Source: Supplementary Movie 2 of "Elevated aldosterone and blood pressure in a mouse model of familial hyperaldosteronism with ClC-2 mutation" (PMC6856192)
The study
The authors made mice carrying one copy of a point mutation (R180Q) in the chloride channel ClC-2, matching a human mutation found in familial hyperaldosteronism type II, and examine their adrenal glands, hormones, blood pressure and adrenal calcium signals.

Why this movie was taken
It is the mutant recording (Clcn2 R180Q/+) of a pair; Supplementary Movie 1 is the wildtype counterpart. An acute adrenal slice (100–150 µm thick) is loaded with Calbryte 520 AM, a calcium indicator that is brighter when calcium is higher, shown in grey. The cells studied are in the zona glomerulosa, near the capsule. The slice is perfused at about 33 °C and the angiotensin II (AT-II) concentration is changed during the recording; the label at top right gives genotype and current AT-II, from none at the start to 1 nM at the end. Single view, 40× objective, one image every 100 ms according to the methods; the movie is bleaching-corrected and appears to be a reduced version of a longer recording. No clock or scale bar; the potassium concentration is unclear. The paper says that bright white spots in such slices are probably apoptotic cells.

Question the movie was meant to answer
What do calcium signals in individual cells of a mutant slice look like over time, and do they differ between AT-II concentrations?

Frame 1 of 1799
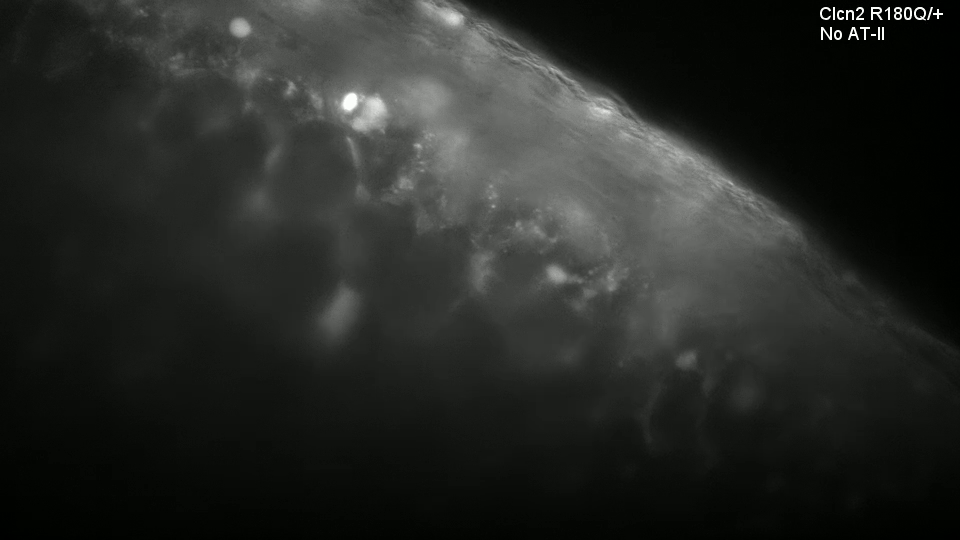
The zona glomerulosa, the aldosterone-making outer layer of the adrenal cortex, lies here just beneath the fibrous capsule, which forms the textured edge of the slice. In other work, its cells rest at a very negative potential set by potassium channels. Angiotensin II acts through Gq-coupled AT1 receptors to release stored calcium and reduce potassium conductance. The resulting depolarization opens voltage-gated calcium channels, and repeated calcium spikes drive aldosterone synthesis. ClC-2 matters because glomerulosa cells keep chloride high enough that opening a chloride channel lets chloride out and depolarizes them. The R180Q allele is expected to increase that current, so mutant cells might spike with little or no hormone. Stepping AT-II up to 1 nM tests how much drive they still need.

At this moment the slice has no AT-II. The subcapsular band carries a diffuse, moderate Calbryte signal with few clear cell outlines, while the deeper tissue is dim, with dark rounded profiles that are probably poorly loaded or out-of-focus cells. The few compact, very bright bodies are probably apoptotic cells with lost calcium control, and the fine puncta may be debris or dye trapped in organelles. One frame cannot separate resting calcium from dye loading, or show whether any cell is spiking; that needs changes over time.

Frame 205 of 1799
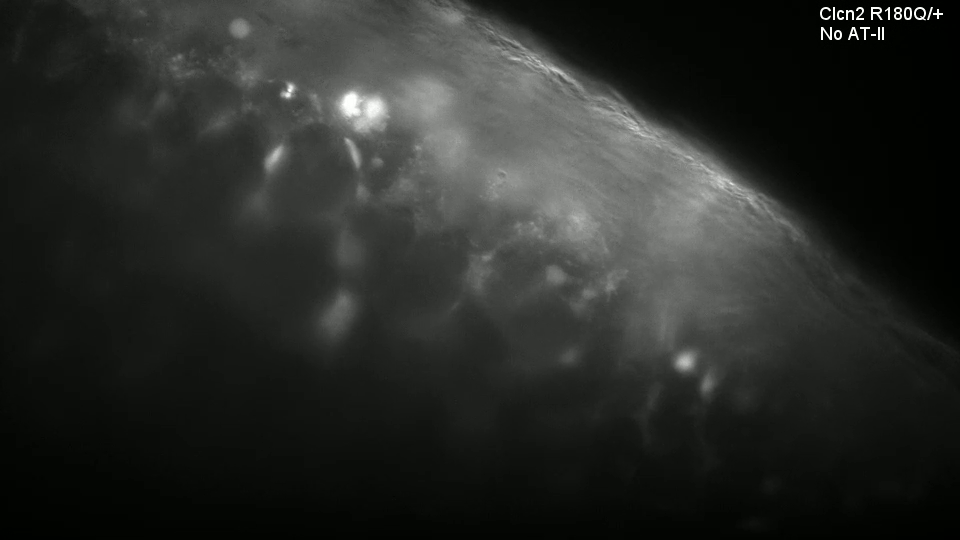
Without AT-II, the slice shows one brief local event and several slow, sustained rises, but no clear repetitive spiking across the glomerulosa. Early on, a spot in the subcapsular band flares as a halo around a small dark centre, then fades, leaving a faint ring. A single-cell calcium transient would fit, but so would a damaged cell rupturing and spilling dye, and one event cannot decide between them.

More gradually, slender curved cells bordering a dark rounded profile brighten and stay bright, as do a compact body deeper in the slice and its neighbour. Their shape and position suggest endothelial or stromal cells between glomerulosa clusters, so the dark profiles may be whole clusters rather than single cells. Sustained calcium elevation, perhaps from stress, is plausible, but other bodies dim while the capsule's texture changes, so focus drift probably contributes. Neither pattern can yet be attributed to R180Q, and fast spikes could fall between the moments compared.

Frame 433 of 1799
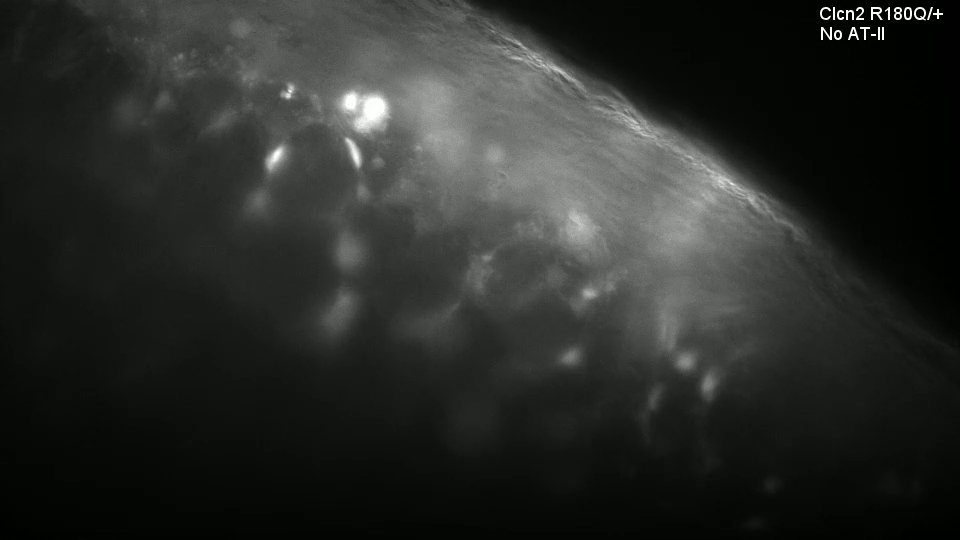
Without AT-II, a small group of subcapsular cells is showing slow local calcium activity at one site after another, while the glomerulosa as a whole still does not spike together. A small body at the inner edge of the band lights first and peaks near frame 223. The dark-centred site, already climbing slowly, peaks again near frame 256. A rounded neighbour toward the capsule then brightens, peaks around frame 305 and slowly declines. The second flare weakens my earlier suggestion of a rupturing cell, which should spill its dye only once, and favours recurring calcium transients. The order, from the inner edge toward the capsule, suggests that activity passed between neighbours, but independent events could look the same. If these are glomerulosa cells, a released signal is likelier than electrical coupling, because functional gap junctions are reported to be rare there (PMC11775451). They may equally be stromal cells: the rises and decays take tens of frames.

Elsewhere the slender cells beside the dark profile remain bright, one probable apoptotic body intensifies, and near the deeper cluster one body dims as another brightens. Lasting calcium changes or focus drift could explain these. Sparse activity without AT-II fits a depolarizing ClC-2, but needs the wildtype comparison.

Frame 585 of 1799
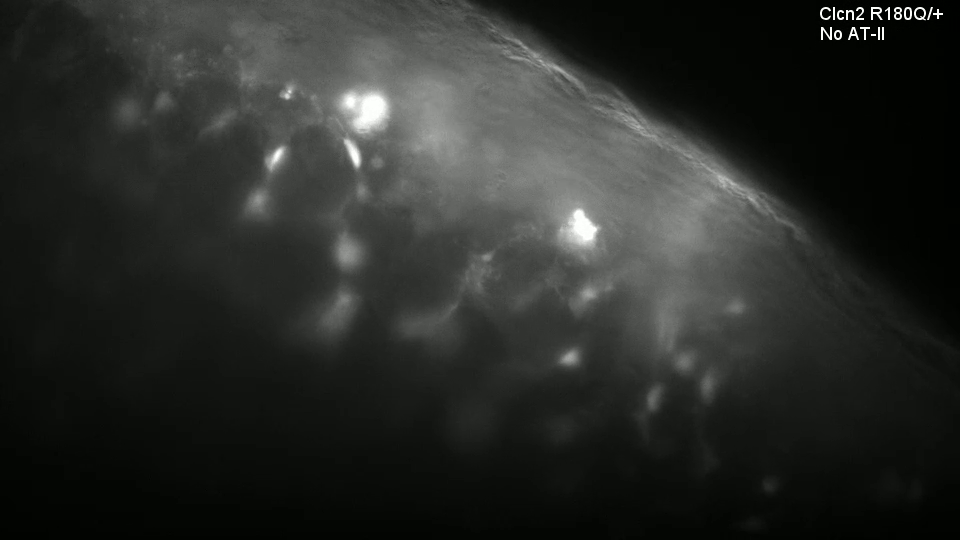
Still without AT-II, one cell or small clump at the inner edge of the subcapsular band goes abruptly into a high-calcium state and stays there. It starts as a diffuse, moderately bright patch, switches on within a few frames (near 463) as a compact, lobed body, dips briefly, and then climbs until its signal is saturated over a growing area. A glomerulosa spike should fall back quickly. This lasting plateau with an irregular outline better fits calcium overload in a failing cell, when pumps can no longer match entry, so it is probably an injured or early apoptotic cell. A prolonged burst of unresolved spikes remains possible, and clipping could hide oscillations.

Its immediate neighbours do not visibly follow, so no calcium wave spreads from it. Late in the interval (frames 568–580) a faint, cell-sized spot at the inner edge of the tissue deeper than it brightens by about a fifth within a few frames and falls back, while the capsule stays steady. That is probably one glomerulosa cell spiking or briefly bursting without hormone. Near the deeper cluster another small body brightens abruptly (frames 538–544) and stays visible; as the signal just beside it falls, it may have moved into place. The rounded cell toward the capsule continues its slow decline. Coordinated glomerulosa spiking is still not evident.

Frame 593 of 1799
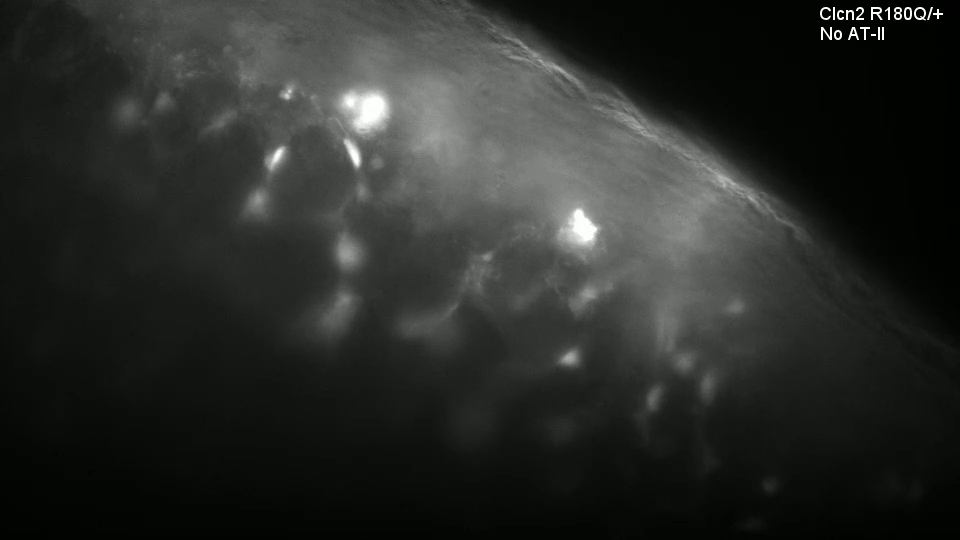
The glomerulosa shows no new calcium event over this short interval, and still no repetitive spiking without AT-II. The whole slice briefly passes through another focal plane and returns. A small cell beneath the calcium-overloaded body looks brighter and sharper for a moment, while cells in the deeper strands blur and the capsule's fibres change texture at the same time. A calcium wave could not alter the capsule and reverse everywhere together, so that cell's apparent flash should not be counted as a transient.

The excursion does show that these cells lie at different depths, which supports focus drift as a cause of the earlier opposite changes. The overloaded body stays saturated in both planes, so its lasting high signal is not just a focus effect and still fits a failing cell. The other large bright body briefly resolves into two rounded parts, either two neighbouring dying cells or fragments of one.

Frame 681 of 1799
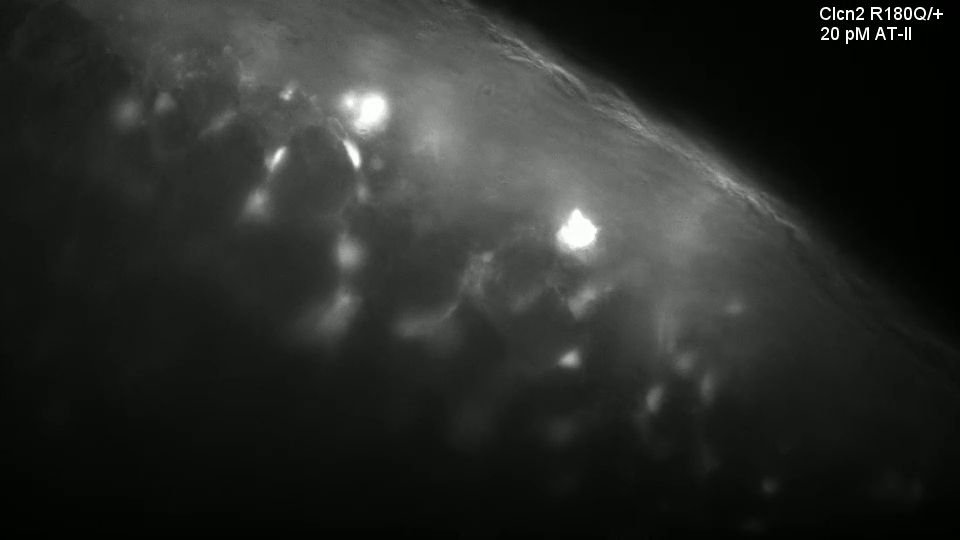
The slice now receives 20 pM AT-II (label from about frame 602), but the glomerulosa has not clearly answered: no cell starts repetitive spiking, and the slender cells and deeper clusters keep roughly the same calcium signal. Near the end (frames 673–676) one small spot deeper than the failing cell lights for a few frames and falls back. It flared once before the hormone, so this repeat probably shows a spontaneously active cell and cannot be credited to AT-II. In other work only about a fifth of mouse glomerulosa cells respond even to 50 pM, mostly with intermittent single spikes (PMC7125102), so weak drive is expected; the peptide may also still be washing in.

The largest change is in the calcium-overloaded body. Its rounded inner part, previously dimmer than the saturated lobe, brightens gradually, and by the end much of it is saturated too. Because the growth is one-sided, glare from the bright lobe alone is unlikely. Overload is probably spreading through the rest of the same failing cell or into a cell pressed against it. Since this began before AT-II, it is poor evidence for a hormone response.

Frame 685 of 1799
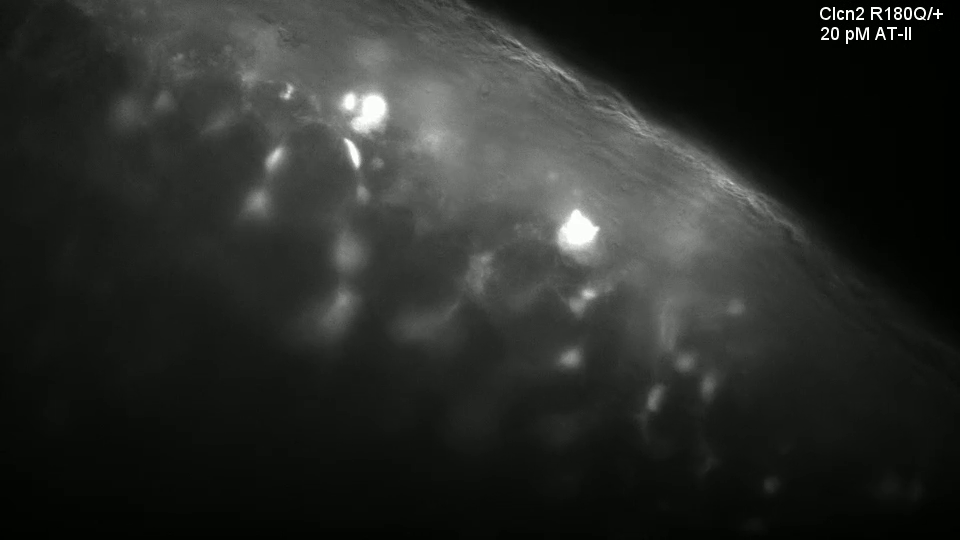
The glomerulosa shows no identifiable calcium response to 20 pM AT-II over these few frames; the tissue has again shifted through focus. Fibres in and just beneath the capsule sharpen while the slender cells and deeper strands soften, and the small cell beneath the overloaded body resolves into a compact bright part beside a dimmer one. These opposite changes across excitable and non-excitable tissue repeat the earlier excursion seen without AT-II, so the small cell's apparent brightening should not be read as a hormone-evoked spike. Unlike before, the slice has not yet returned to its former plane. Slight swelling, relaxation or a perfusion disturbance could move it, but the frames cannot say which.

The failing cell's main lobe stays saturated, supporting lasting calcium overload. Its inner margin looks dimmer and more diffuse in this plane, so focus may have contributed to the spread I described earlier.

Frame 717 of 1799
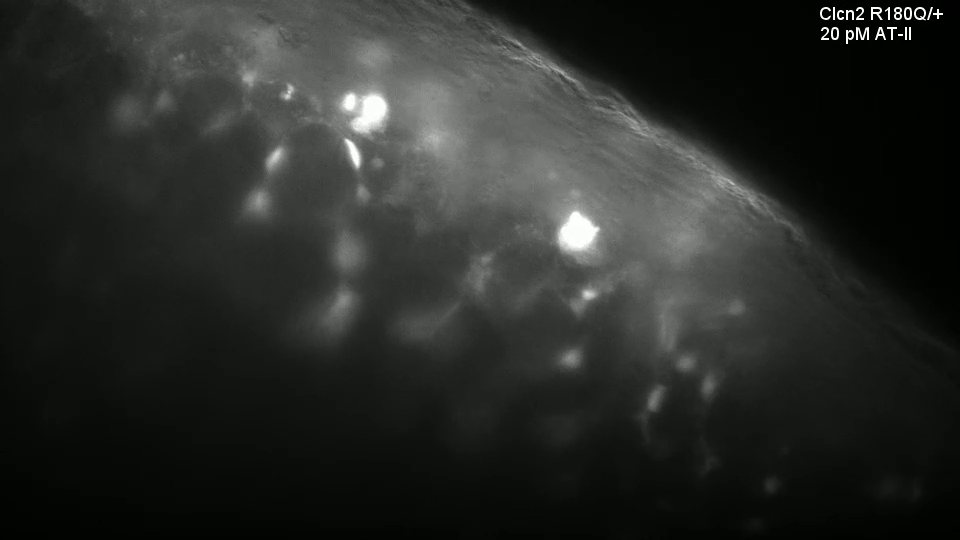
Calcium overload in the failing cell is probably still spreading inward. Its rounded inner margin, grey at first, brightens step by step until most of it merges with the saturated lobe, while the capsule fibres and the small cell beneath it stay nearly unchanged. With the focal plane now almost steady, this restores some weight to the spread I had partly put down to focus. Slow calcium entry through a leaky membrane, or into a cell pressed against it, would fit; a glomerulosa spike would rise and fall instead.

At 20 pM AT-II the rest of the glomerulosa still shows no repetitive spiking or coordinated rise. A small spot at the inner edge of the subcapsular band, near the large bright pair, becomes clearer early and persists, but fine processes in the deeper cluster sharpen too, so refocusing is the likelier cause. The slice has not returned to its earlier plane, so baseline comparisons across the dose change are unreliable.

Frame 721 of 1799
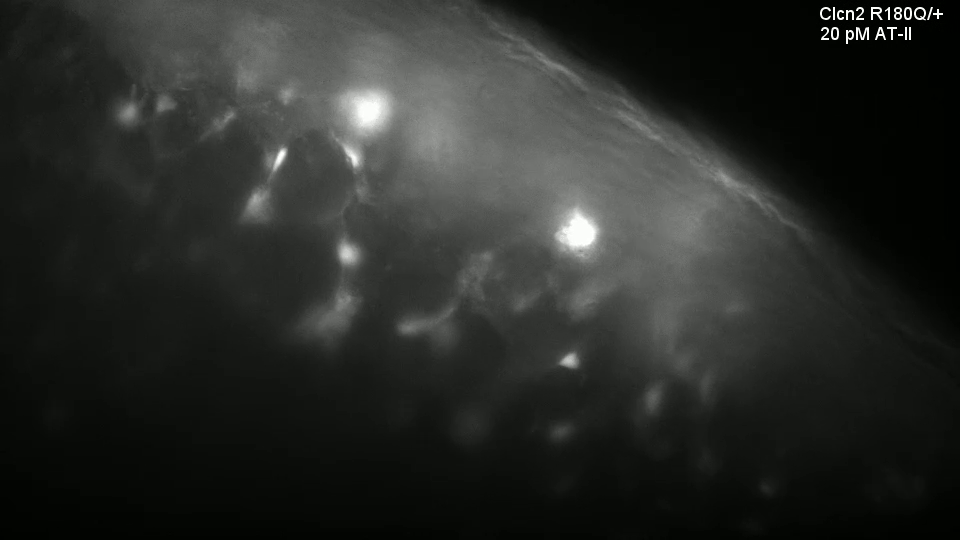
The glomerulosa gives no identifiable calcium response to 20 pM AT-II here; the slice has abruptly moved back through focus, this time favouring the deeper tissue. The slender cells and bodies around the dark profiles sharpen, while the capsule fibres and the small cell beneath the failing cell blur and the large bright pair merges into one glow. Opposite changes that include the non-excitable capsule rule out a hormone-driven calcium wave as the main cause.

The sharper plane shows the slender cells joined by thin processes into strands that border rounded dark areas. This strengthens the idea of capillary or stromal cells wrapping clusters of poorly visible glomerulosa cells, so their brightness probably says little about AT-II-driven spiking.

The failing cell stays saturated at its core, but its inner flank now looks lobed and grainy, possibly from blebbing. Because that margin changes with depth, the inward spread I favoured in the last note is again uncertain.

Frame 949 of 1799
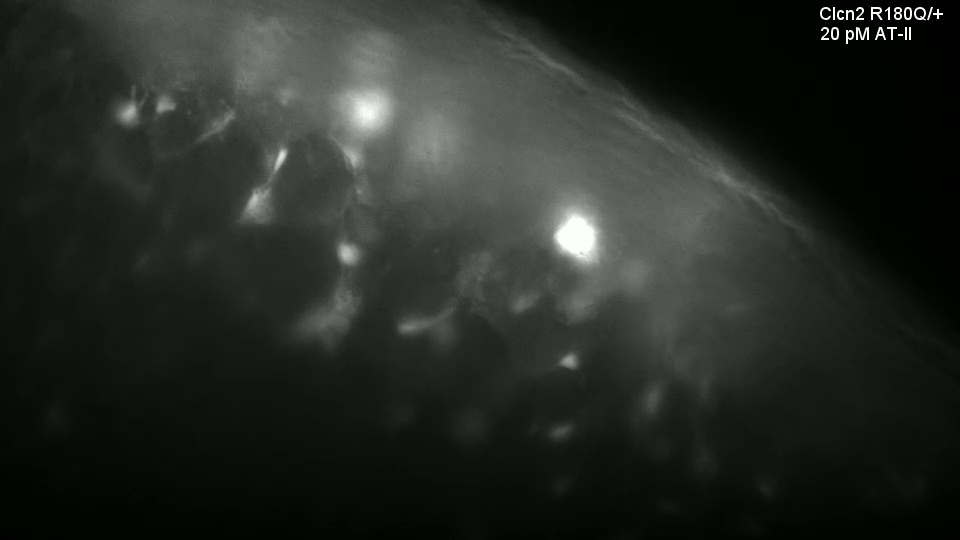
At 20 pM AT-II, individual glomerulosa cells now fire isolated calcium spikes and one short bout, without recruiting the tissue around them. An oval cell wedged between the foot of the arch-shaped profile and the profile beside the grainy curved cell flashes at frame 901 to about half above its resting signal and is dark again within a few frames. It lights again at frame 928 and stays up, fluctuating, to the end of the interval. A cell inside the dark profile next to the failing cell flashes twice (frames 799 and 808), and others in the arch, beside its outer slender cell and deeper in the slice brighten briefly. The capsule and slender cells do not change with these flashes, so refocusing cannot explain them. Rapid onset and a repeated bout fit voltage-gated calcium entry, which in other work produces AT-II spikes even with stores emptied (PMC7125102). Their appearance inside dark profiles suggests that those profiles are clusters of glomerulosa cells with low resting calcium. The new focal plane may have made these cells easier to see, so AT-II is a probable but unproven cause.

Beside the failing cell a soft, rounded cell flickers on near frames 775, 802 and 829, then settles slightly above its starting level. The failing cell's saturated area grows, most of it late, so its calcium overload is probably still extending. One slender cell loses signal gradually, consistent with slow drift.

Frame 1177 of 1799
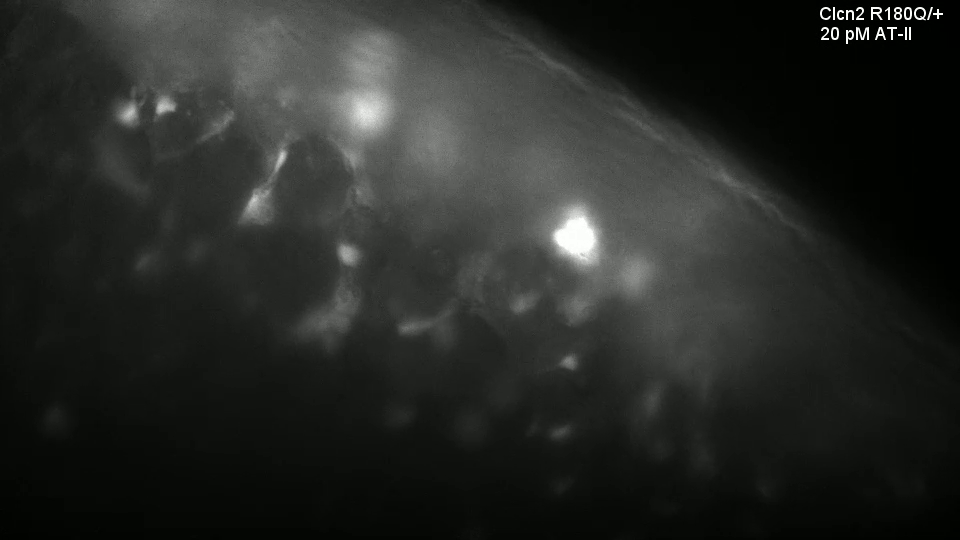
At 20 pM AT-II the glomerulosa stays sparsely active, cell by cell, with no coordinated spiking. The oval cell at the foot of the arch ends its bout within the first few frames (by about 958), so the bout lasted roughly 30 frames and switched off abruptly. Later, single brief flashes come from a cell beside the top of the arch (frame 994), from inside the arch (near 1072), from the profile next to the failing cell (1147, its third flash at this dose) and, at the end, from two or three touching patches in the profile beside the grainy curved cell (1174). A cell deeper in the slice stays raised from about 985 to 1100, with small repeated upstrokes. The capsule does not change in step. Isolated spikes and a rare bout are what weak AT1 drive would give, but one slice cannot exclude spontaneous firing.

Beside the failing cell, the soft, rounded cell rises much more slowly, peaks near frame 1050, then falls partway and stays above its starting level. A burst of unresolved spikes or slow release and reuptake could produce it; stress from the dying neighbour is another possibility. The failing cell remains saturated and bulges slightly toward the capsule, consistent with continued overload, swelling or blebbing.

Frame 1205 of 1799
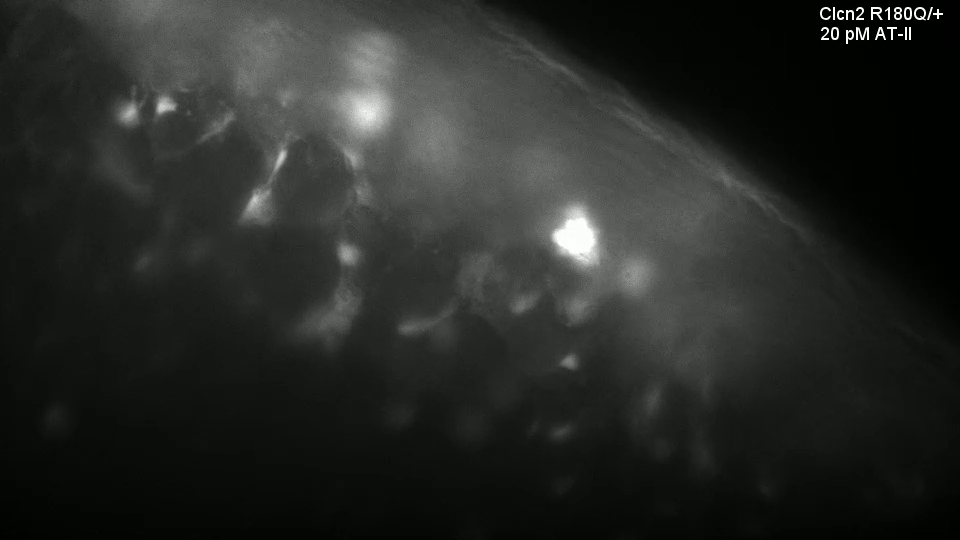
No glomerulosa cell starts a clear calcium spike in this short interval at 20 pM AT-II, which fits firing that is sparse at this dose; there is only a faint local change. In the subcapsular band, between the large bright pair and the failing cell, a broad, weak patch becomes slightly clearer early and remains to the end. Its soft outline suggests a cell or small group well outside the focal plane. A modest, sustained calcium rise there is possible, but a single brief spike would have faded.

The slice also refocuses slightly: the capsule folds sharpen, and the soft, rounded cell beside the failing one gains a dimmer centre while its overall signal barely changes. Focus could therefore account for the faint patch too, and it is not good evidence for AT-II drive.

The failing cell stays saturated. Its overload persists without visibly recruiting the neighbours.

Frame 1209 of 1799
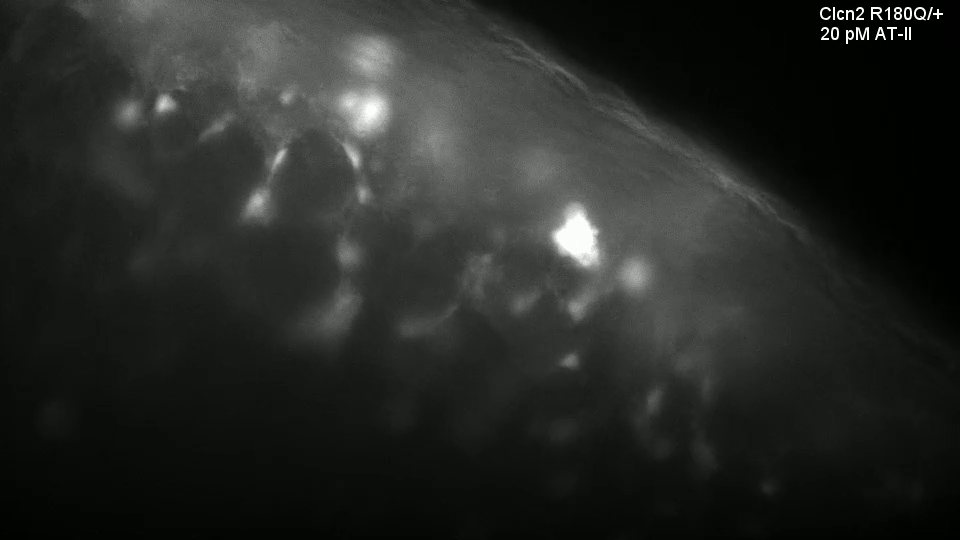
The glomerulosa gives no identifiable calcium response to 20 pM AT-II here; the tissue has abruptly shifted through focus, and the new plane holds to the end. The capsule folds sharpen and the large bright pair again resolves into two rounded parts, while several slender cells and small bodies deeper in the slice blur. Opposite changes starting together, with the non-excitable capsule included, cannot be a hormone-driven wave.

A slender cell bordering the large dark profile, on the side nearest the bright pair, becomes distinct in the same step, so the signal swings I described in such cells need not be calcium. The rounded cell beside the failing one loses its dimmer centre and looks compact and brighter, which weakens my earlier case for a purely local calcium rise there. A soft patch capsule-ward of the failing cell also clears, probably an out-of-focus cell.

The failing cell stays saturated in this plane too, so its overload persists, although its more elongated outline may reflect depth.

